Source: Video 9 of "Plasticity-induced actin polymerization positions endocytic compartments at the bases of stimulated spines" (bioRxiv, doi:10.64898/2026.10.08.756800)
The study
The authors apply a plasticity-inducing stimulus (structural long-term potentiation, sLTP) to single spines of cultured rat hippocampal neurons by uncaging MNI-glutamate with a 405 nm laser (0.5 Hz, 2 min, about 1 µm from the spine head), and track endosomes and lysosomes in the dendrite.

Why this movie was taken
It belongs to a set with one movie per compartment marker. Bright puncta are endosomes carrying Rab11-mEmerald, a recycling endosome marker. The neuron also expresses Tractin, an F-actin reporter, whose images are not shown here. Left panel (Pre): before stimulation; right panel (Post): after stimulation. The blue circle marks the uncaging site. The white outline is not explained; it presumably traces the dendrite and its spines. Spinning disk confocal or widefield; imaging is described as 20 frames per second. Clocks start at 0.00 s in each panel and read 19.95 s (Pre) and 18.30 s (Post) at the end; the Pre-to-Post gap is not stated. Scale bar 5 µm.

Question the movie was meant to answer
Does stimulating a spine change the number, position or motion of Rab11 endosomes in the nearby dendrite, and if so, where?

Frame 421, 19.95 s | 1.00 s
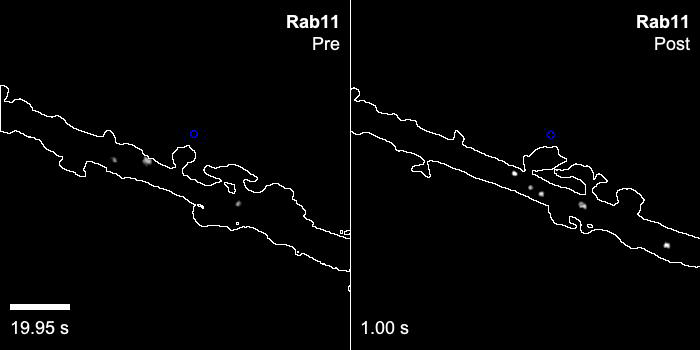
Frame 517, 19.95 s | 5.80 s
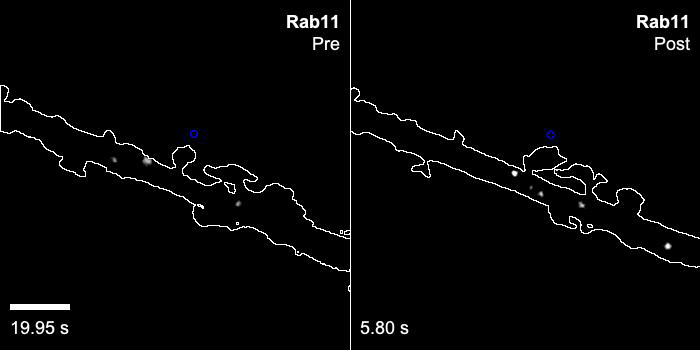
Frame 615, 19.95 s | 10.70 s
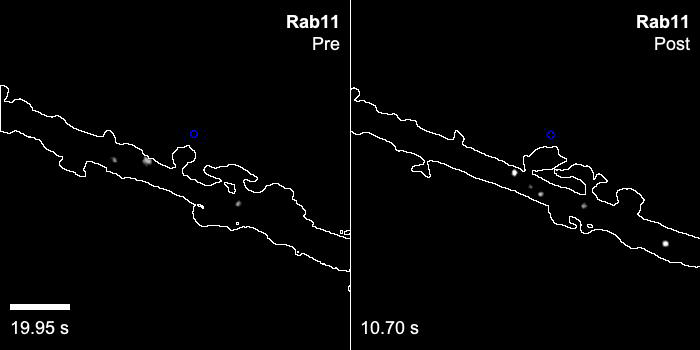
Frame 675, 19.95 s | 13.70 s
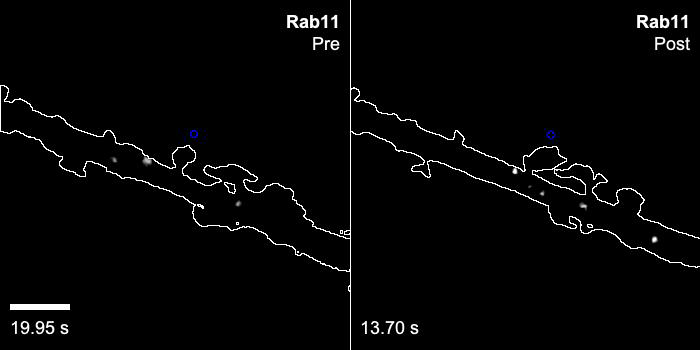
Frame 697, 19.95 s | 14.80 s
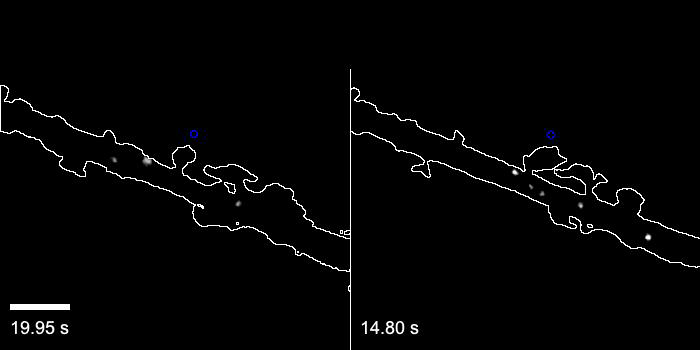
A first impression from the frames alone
Three Rab11 endosomes tightly held beneath the stimulated spine for the whole recording, none entering it. Seen: three puncta stay within about 0.2 µm for nearly 20 s. Before stimulation, three endosomes crossed the same stretch without entering the spine, or wandered nearby in shifts of 1-2 µm. Inference: the tightness of confinement, more than dwell time, separates the two states. It suggests tethering (actin, myosin V, stalled motors) rather than simple motor release. The endosomes wait in the shaft rather than the head, so any supply of membrane would have to come from the shaft or neck base. The study was designed to look for such a change. Arrival fell in the unseen gap, and the study's Video 4 shows one comparable parked endosome before stimulation.

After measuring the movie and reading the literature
Recycling endosomes parked beneath a stimulated dendritic spine
After one spine was stimulated, three recycling endosomes stayed almost motionless for about 20 seconds in the dendrite beneath it, which is the paper's own main result plotted from this same recording; some endosomes farther away, before stimulation, or in a mock-stimulated dendrite were held just as tightly.

What this movie cannot test comes first: the cause of the parking, the tether, and whether a Rab11 mock dendrite would look the same. The actin channel is not in it, arrival falls in the unseen gap, and no Rab11 mock movie is available.

The observation itself is right. All three recycling endosomes within 5 µm of the uncaging point stay within about 0.23 µm of their median position for the whole Post recording (second localisation). Before stimulation 0 of 6 tracks are held, and three cross the same stretch. This is not frozen video: every kept frame differs, the puncta do not jitter as one body, and a fifth endosome runs about 5 µm in the same frames.

Two endosomes the first reader left out matter. A fourth is parked 5.7 µm along the shaft, nearly as tightly. The fifth, about 12-13.5 µm away, is equally still for five seconds before it moves.

In the other movies, a sustained hold near the spine after stimulation recurs in 3 of 4 sLTP movies and fails the strict test in Video 7, where tracking fragments. Near Pre holds are 0 of 5 across the sLTP movies. The Rab4 mock movie has one near hold before the mock (1 of 1) and none after (0 of 2), with 2 of 8 and 2 of 10 far away. Stimulation thus changes how often endosomes park in these movies. Tightness is another matter: among confined five-second windows the median radius is 0.062 µm near, 0.061 far, 0.064 in the mock movie and 0.083 Pre (37, 38, 28 and 8 windows). The windows are pooled and the cut-off compresses differences, but they do not support the reader's inference that tightness, more than dwell time, separates the states. In this one dendrite, though, no Pre window is confined.

That no endosome enters the head holds for the displayed pixels, but the display is thresholded and shows one plane.

The paper reports all of this as its main claim. Figure S8 plots this recording, with four diffusive dots and one active run inside raised F-actin. Figure 1 gives paired Rab11 statistics, Figure S2D the gradient, Figure S3C the Rab11 mock, Figure 2 the latrunculin test, and Figure S6 retention and altered switching. The Discussion offers both anchoring and rheology. Nearest earlier work: GluA1 vesicles and lysosomes at actin patches.

Verdict: a true observation, already in the source paper; tethering against crowding is undetermined.

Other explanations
1. Myosin or other active tether. For: myosin Va tethers dendritic lysosomes, and the authors raise anchoring. Against: nothing here tests it; passive hindrance by F-actin fits equally. About 40% as a contributor.
2. Chance or constitutive parking. For: mock movie near Pre 1 of 1, far 2 of 8 Pre and 2 of 10 Post; Video 4 Pre far 1 of 9; arrival unseen. Against: near Pre 0 of 5 across the sLTP movies, near mock Post 0 of 2, and the authors' n = 9 paired data. About 13% for this dendrite.
3. Display, drift or frozen-frame artefact. Against: mixed-sign jitter and a moving fifth endosome in the same frames. About 2%.
4. 'None enters the spine' merely reflects thresholding and one focal plane. About 30%; not testable in this file.

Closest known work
The source preprint (opened): same finding, same recording.
PMC11326776 (opened passages; Wong 2024), the nearest earlier paper: GluA1 vesicles confined near sLTP sites by shaft F-actin, altered rheology, a radius-of-confinement analysis (pre-exocytosis vesicles, unstimulated cells), myosin V model. Same mechanism; cargo is GluA1 vesicles, not Rab11 endosomes.
PMC6669925 (opened passages; van Bommel 2019): lysosomes stall at F-actin patches at spine bases; passive barrier plus myosin Va tether; LatA mobilises. Differs: lysosomes, no single-spine stimulation.
PMC10914971 and PMC5411814 (abstract openings only): BDNF mRNA confined under spines by cLTP; syt-IV cargo entering spines.
Left as new: only the weak, untested note that hold radius looks alike in every condition.

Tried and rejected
Stage drift, frozen frames and outline artefacts: rejected. Specks from the uncaging circle detected as tracks in a check: removed. Tighter confinement near the spine than elsewhere: no difference. Pre signal in the spine head: bottom-edge pixels, not the head. 'Parking in all four other sLTP movies': narrowed to 3 of 4 by the strict test. 'Mock refutes the finding': only in part, since near mock Post is 0 of 2.

